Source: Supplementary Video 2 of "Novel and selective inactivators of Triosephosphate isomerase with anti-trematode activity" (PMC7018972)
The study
The authors screen small molecules against triosephosphate isomerase, a glycolytic enzyme, of the liver fluke Fasciola hepatica, and test selected compounds on F. hepatica and on the blood fluke Schistosoma mansoni in culture.

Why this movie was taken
It is the control for a companion movie of adult worms given compound 187 (10 µM in that movie's caption; the methods give 5 µM for adults). Adult worms, 42 days old, from infected hamsters were kept in 24-well plates in Basch medium with serum at 37 °C, about five males and two females per well, and viewed on an inverted light microscope. These worms did not get the compound; whether they got DMSO alone is not stated. Single panel, transmitted light, no fluorescent marker. Adults were scored at 4, 8 and 24 h; which time point this is, the frame interval and the scale are not given.

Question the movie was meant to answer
How do adult worms look and behave in culture without the compound, including their movement and any attachment by the suckers to the dish floor?

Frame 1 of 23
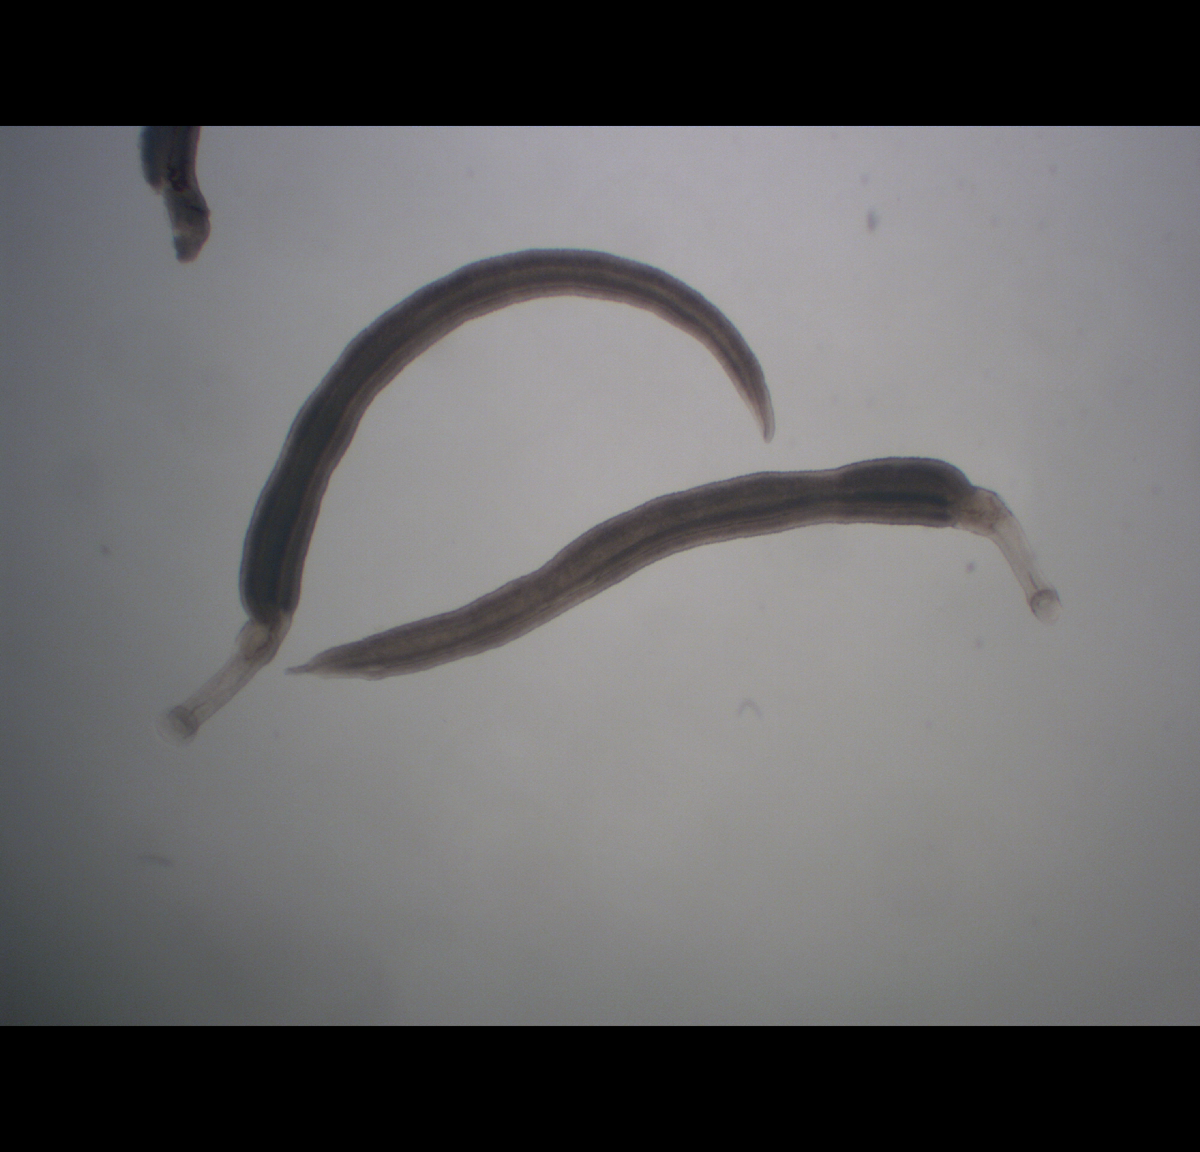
Two adult *Schistosoma mansoni*, probably males, lie unpaired in culture with their bodies extended and intact. Each has a slender, translucent forebody ending in the cup-shaped oral sucker, then a thick, dark hindbody tapering to the tail. A rounded mass at the step between these regions is in the right place for the ventral sucker, and is clearest in the arc-shaped worm. The long stripes along the hindbody fit the rolled body walls that form the groove where a male holds a female, though gut pigment from digested blood may add to the darkness. A third worm is only partly in view, and its sex cannot be judged.

In the host, the suckers grip vein walls while circular and longitudinal muscles beneath the syncytial tegument lengthen, shorten and bend the body under nervous control. Adult schistosomes are known to consume about their dry weight in glucose every 5 hours and to turn much of it into lactate (PMC2862721), so blocking triosephosphate isomerase could plausibly starve this muscle of ATP. These worms, without the compound, supply the baseline.

One worm is bent in a broad arc and the other in a shallow S, with both forebodies stretched out, so the longitudinal muscles are not in general contracture. The outlines are smooth, with no obvious blebbing at this magnification. A single frame cannot establish movement or whether either sucker is gripping the floor.

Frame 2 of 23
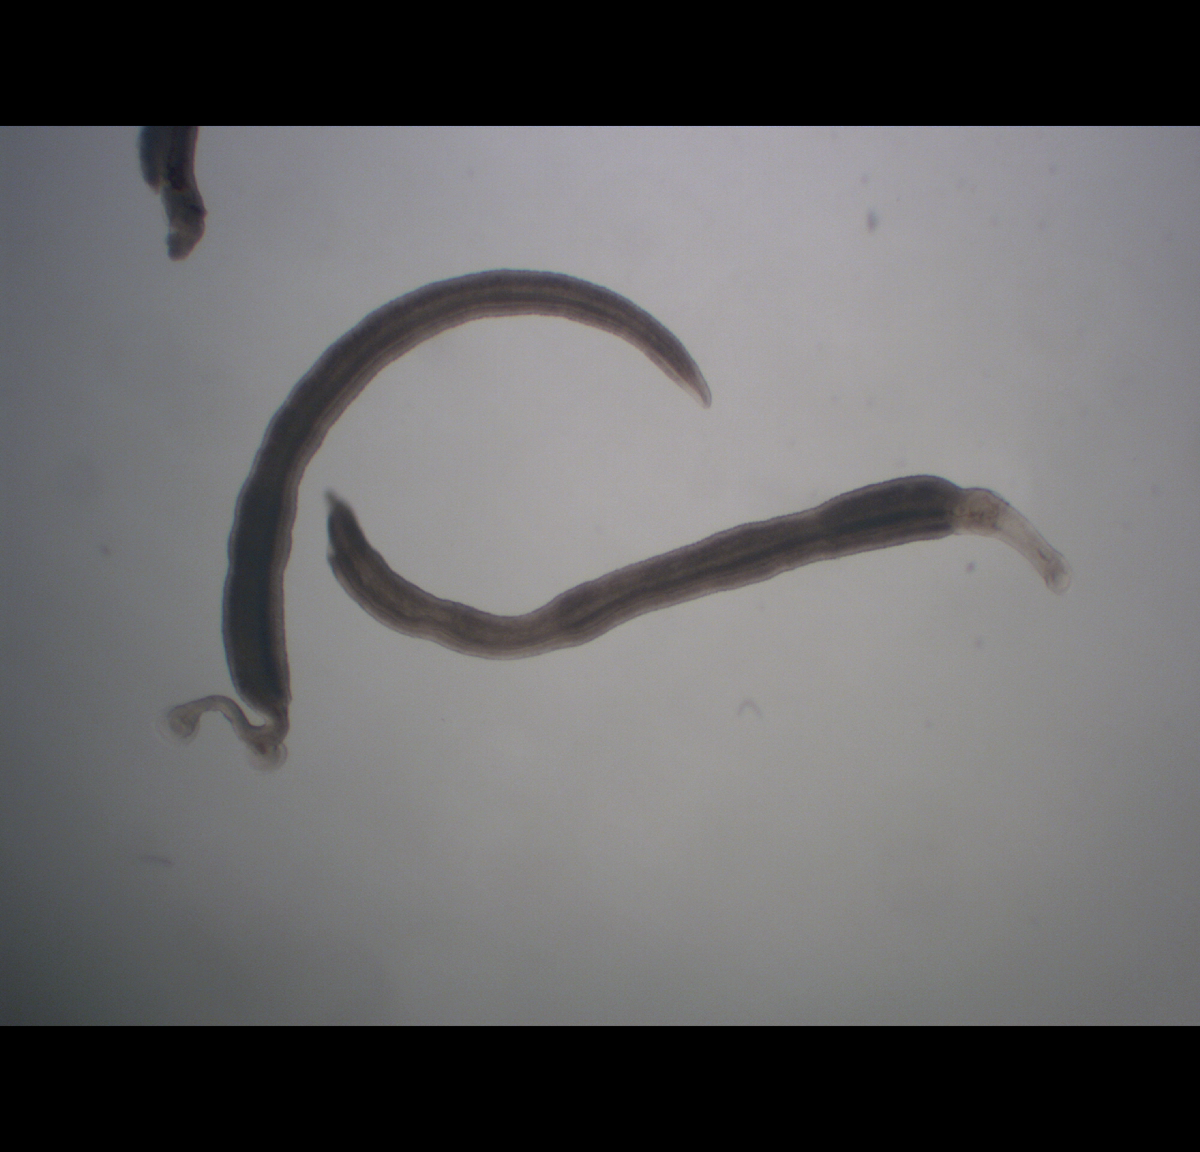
The arc-shaped worm probably now has its oral sucker fastened to the dish. The sucker stays almost exactly where it was while the hindbody advances along its own curve toward it, the tail following. The translucent forebody, straight before, is folded into a slack loop between the two, and a second cup at its base is probably the ventral sucker swung into view. This fits one half of a looping crawl: hold with the oral sucker, bring up the body, then plant the ventral sucker nearby. Whether the ventral sucker is gripping is unclear, and drift against a tethered head could contribute.

The second worm swings its tail through a wide bend while the front of its hindbody barely moves, as expected if longitudinal muscle shortens on the inner side of the curve. Its forebody shortens and thickens, and its oral sucker shifts, so that sucker was probably not firmly fixed. Both worms therefore have working, regionally controlled muscle.

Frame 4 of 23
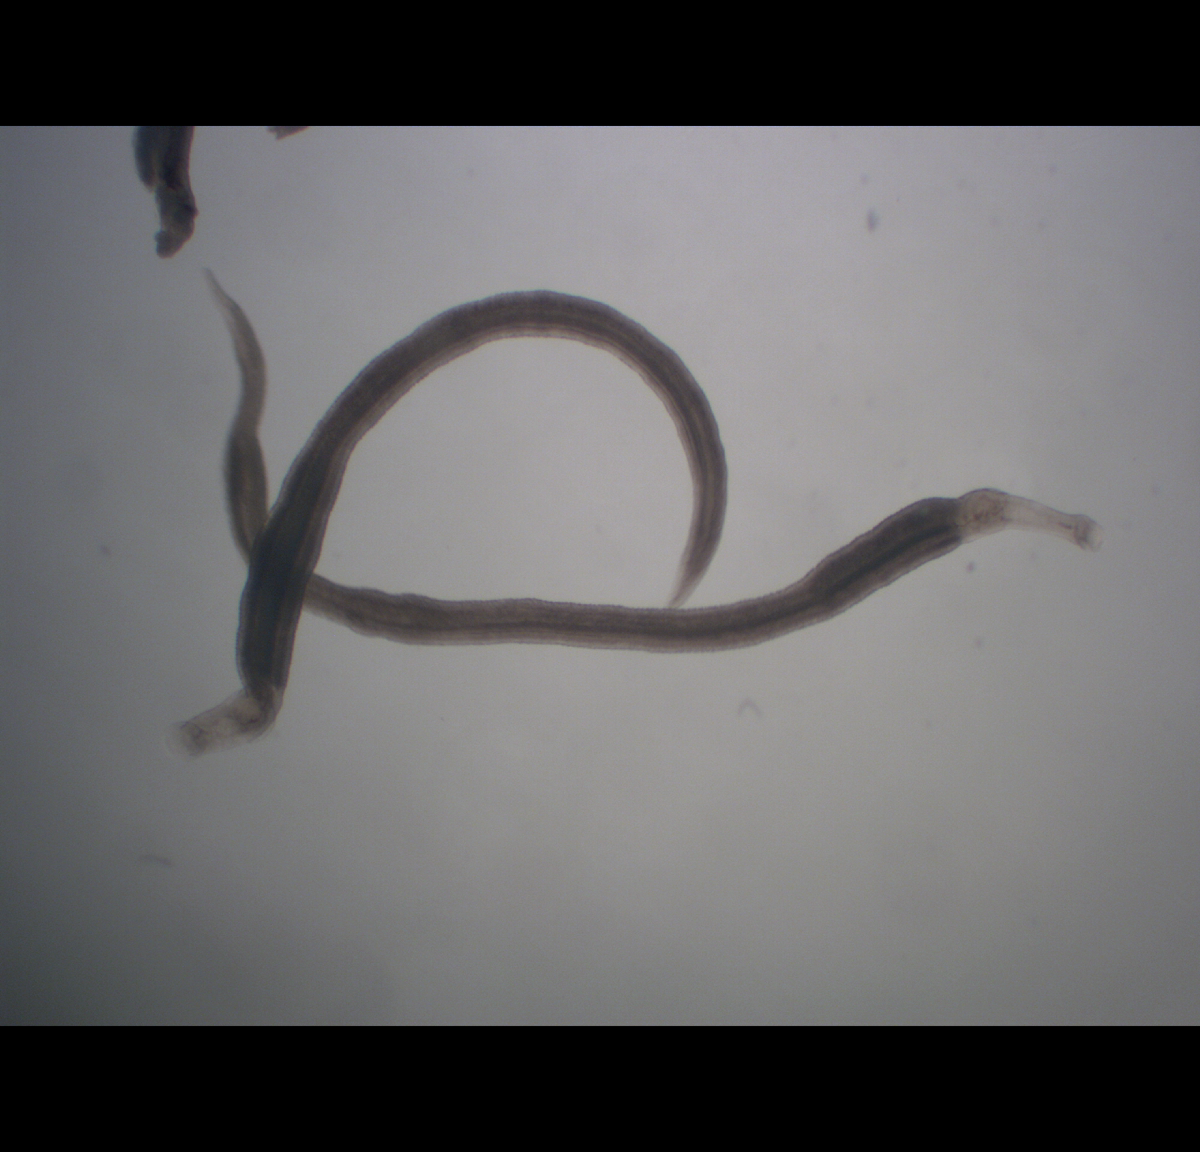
The second worm is extending its hindbody, probably because its circular muscles squeeze tissue that keeps its volume, so the body narrows as it lengthens. The hindbody grows by roughly 40% and its front half becomes visibly slimmer, while the tail slides across the other worm and ends well beyond it. A narrow waist near the tail could mean that contraction varies along the body, perhaps as a travelling wave, although a twist of the flattened body would also narrow it. The base of the forebody, where the ventral sucker sits, hardly moves while the oral sucker swings and reaches outward, so the ventral sucker is a likely anchor, though its grip cannot be seen.

The arc-shaped worm appears to complete half of a looping step. Its oral sucker holds almost the same place, slipping only slightly late in the interval, while the ventral sucker, still a distinct flared cup at first, draws nearer and settles as a rounded disc at the forebody's base. The forebody takes up its slack and contracts into a short, thick stub. This is what replanting the ventral sucker beside a held oral sucker should look like, but neither grip is visible directly. Its hindbody also lengthens by nearly a fifth and curls its tail inward while the forebody shortens, evidence that the two body regions contract independently.

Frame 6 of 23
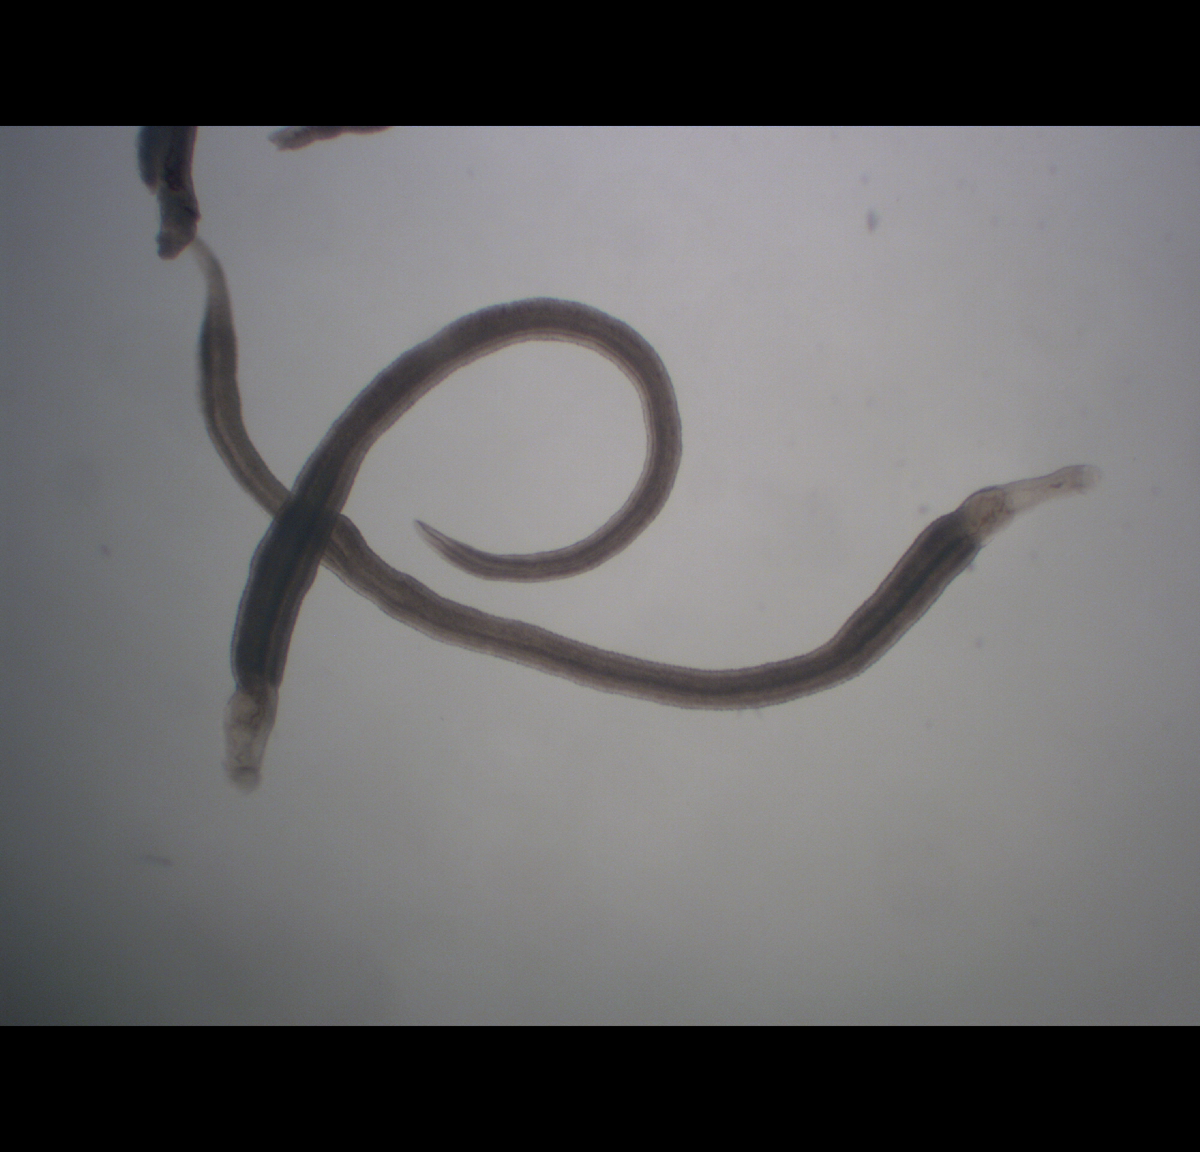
The arc-shaped worm has let go with its oral sucker. The sucker moves little through the first half of the interval, then the forebody swings into line with the hindbody and points the sucker to a new spot. The forebody pivots about its base, where the ventral sucker that settled in the last interval barely moves. The worm has therefore probably handed its grip from the oral to the ventral sucker, as a looping step requires, although stiff body muscle or friction could also keep the base still. Meanwhile its hindbody coils steadily toward the tail tip even though it has grown longer by about an eighth, so circular muscle probably lengthens it while longitudinal muscle on the inner side stays shorter than on the outer side.

The second worm gives some support to the travelling-wave idea: its waist moves toward the tail tip, with thicker body following behind, as expected if circular contraction passes backward and longitudinal shortening follows. A rolling twist of the flattened tail, which is partly lifted out of focus, remains possible. Its forebody again sweeps about a nearly fixed base, and its mid-hindbody bends deeper. The tail tip now reaches the third worm, which hardly moves, while another worm end extends into view nearby.

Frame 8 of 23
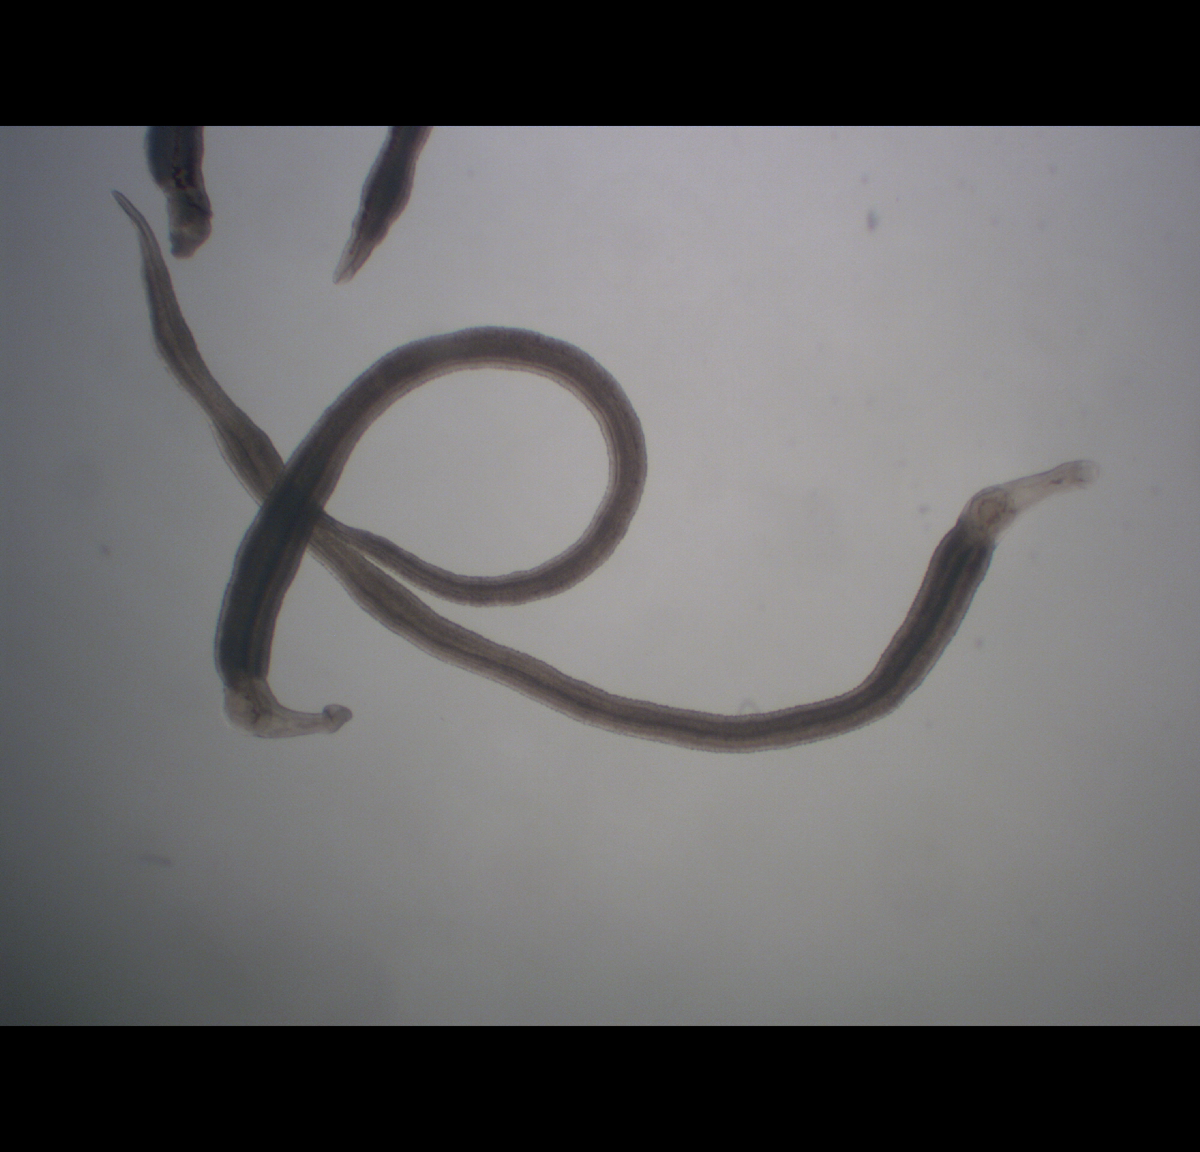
The arc-shaped worm is searching with its forebody. It bends sharply at the base, swings through about a right angle, then lengthens and thins, so the oral sucker stands out as a flared cup. Longitudinal shortening on one side probably makes the turn, and circular squeezing the reach. The base scarcely moves, again consistent with a ventral-sucker anchor, though its grip is not visible. Meanwhile the coil tightens and the tail slides across the worm's own hindbody.

The second worm quiets its forebody: both the oral sucker and the base, where a ring is probably the ventral sucker, stay almost in place while the hindbody bows deeper and lengthens by roughly a tenth. Two-point attachment could explain this, as could a pause in forebody muscle activity. Its tail swings past the third worm, so that contact was brief. A new waist with wider body on either side appears in the tail, but the body's long stripes and pale edges run obliquely there, so a twist of the flattened tail explains it at least as well as another contraction wave. The nearby worm end extends farther into view, so a further worm is also motile.

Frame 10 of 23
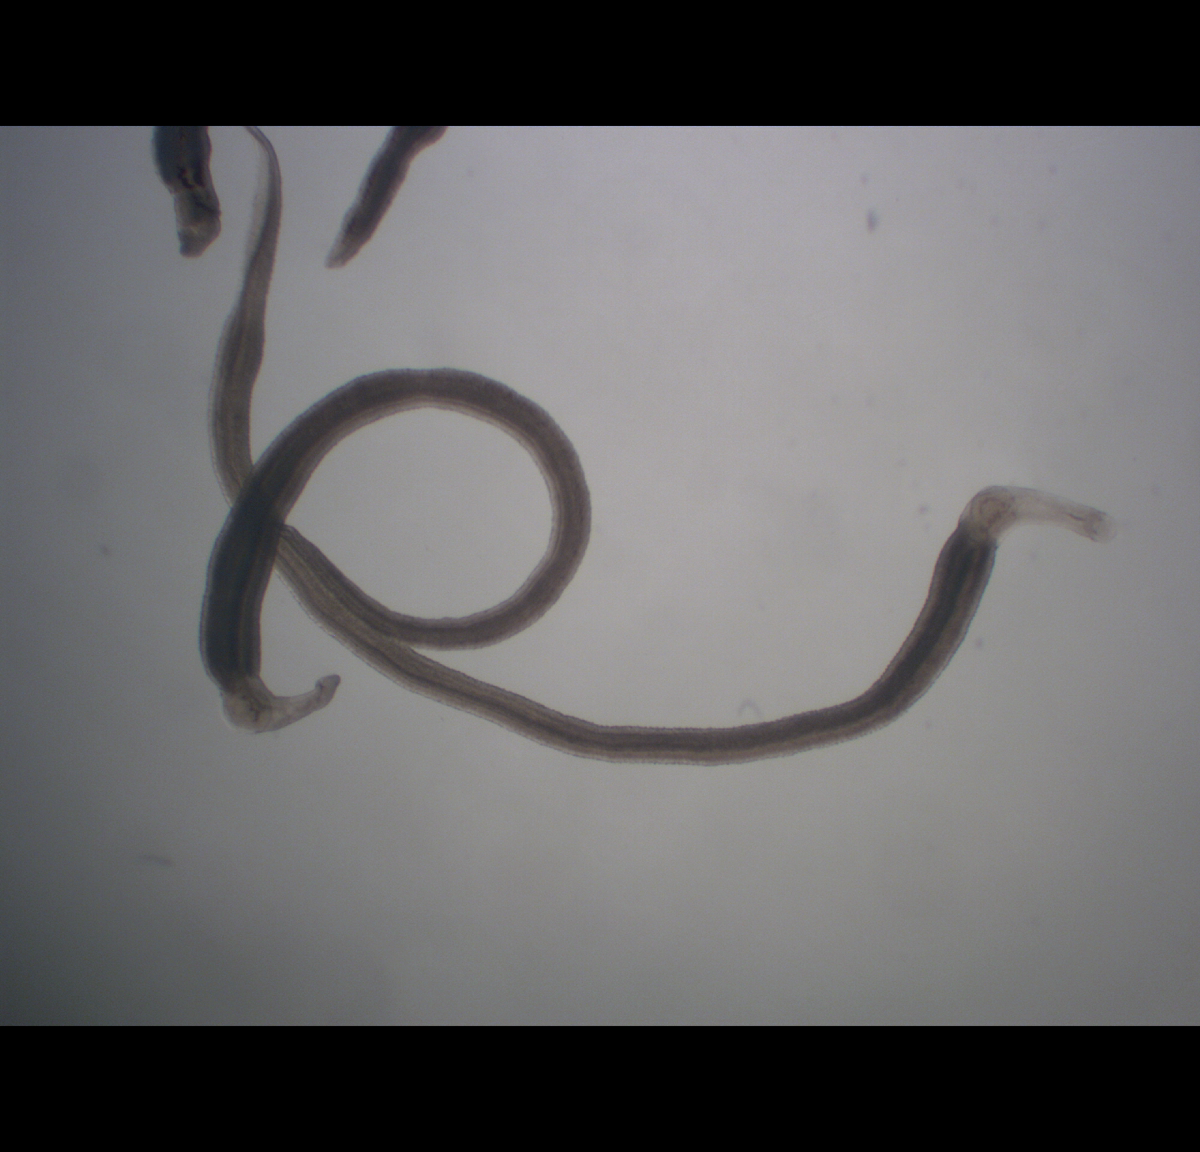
The second worm resumes searching with its forebody, which turns about its base early in the interval and then slows. Its oral sucker moves to a new position, so any oral grip has ended, or the earlier stillness was only a pause. The base again stays nearly fixed, strengthening the case for a ventral-sucker anchor without showing suction. Its tail sweeps between the two partly seen worms and then beyond view. A sharp bend forms near the crossing and opens as the tail lengthens, probably through uneven longitudinal contraction followed by circular squeezing. With the tip hidden, another tailward wave cannot be confirmed.

The arc-shaped worm shortens its forebody slightly and curls it inward about a steady base. Its hindbody loop tightens, and thicker tissue now reaches the crossing. That could mean the tail slid farther beneath the bodies, or that longitudinal muscle shortened it; the tip stays hidden. These untreated worms thus combine anchored, local searching with independent hindbody bending, rather than travelling across the dish.

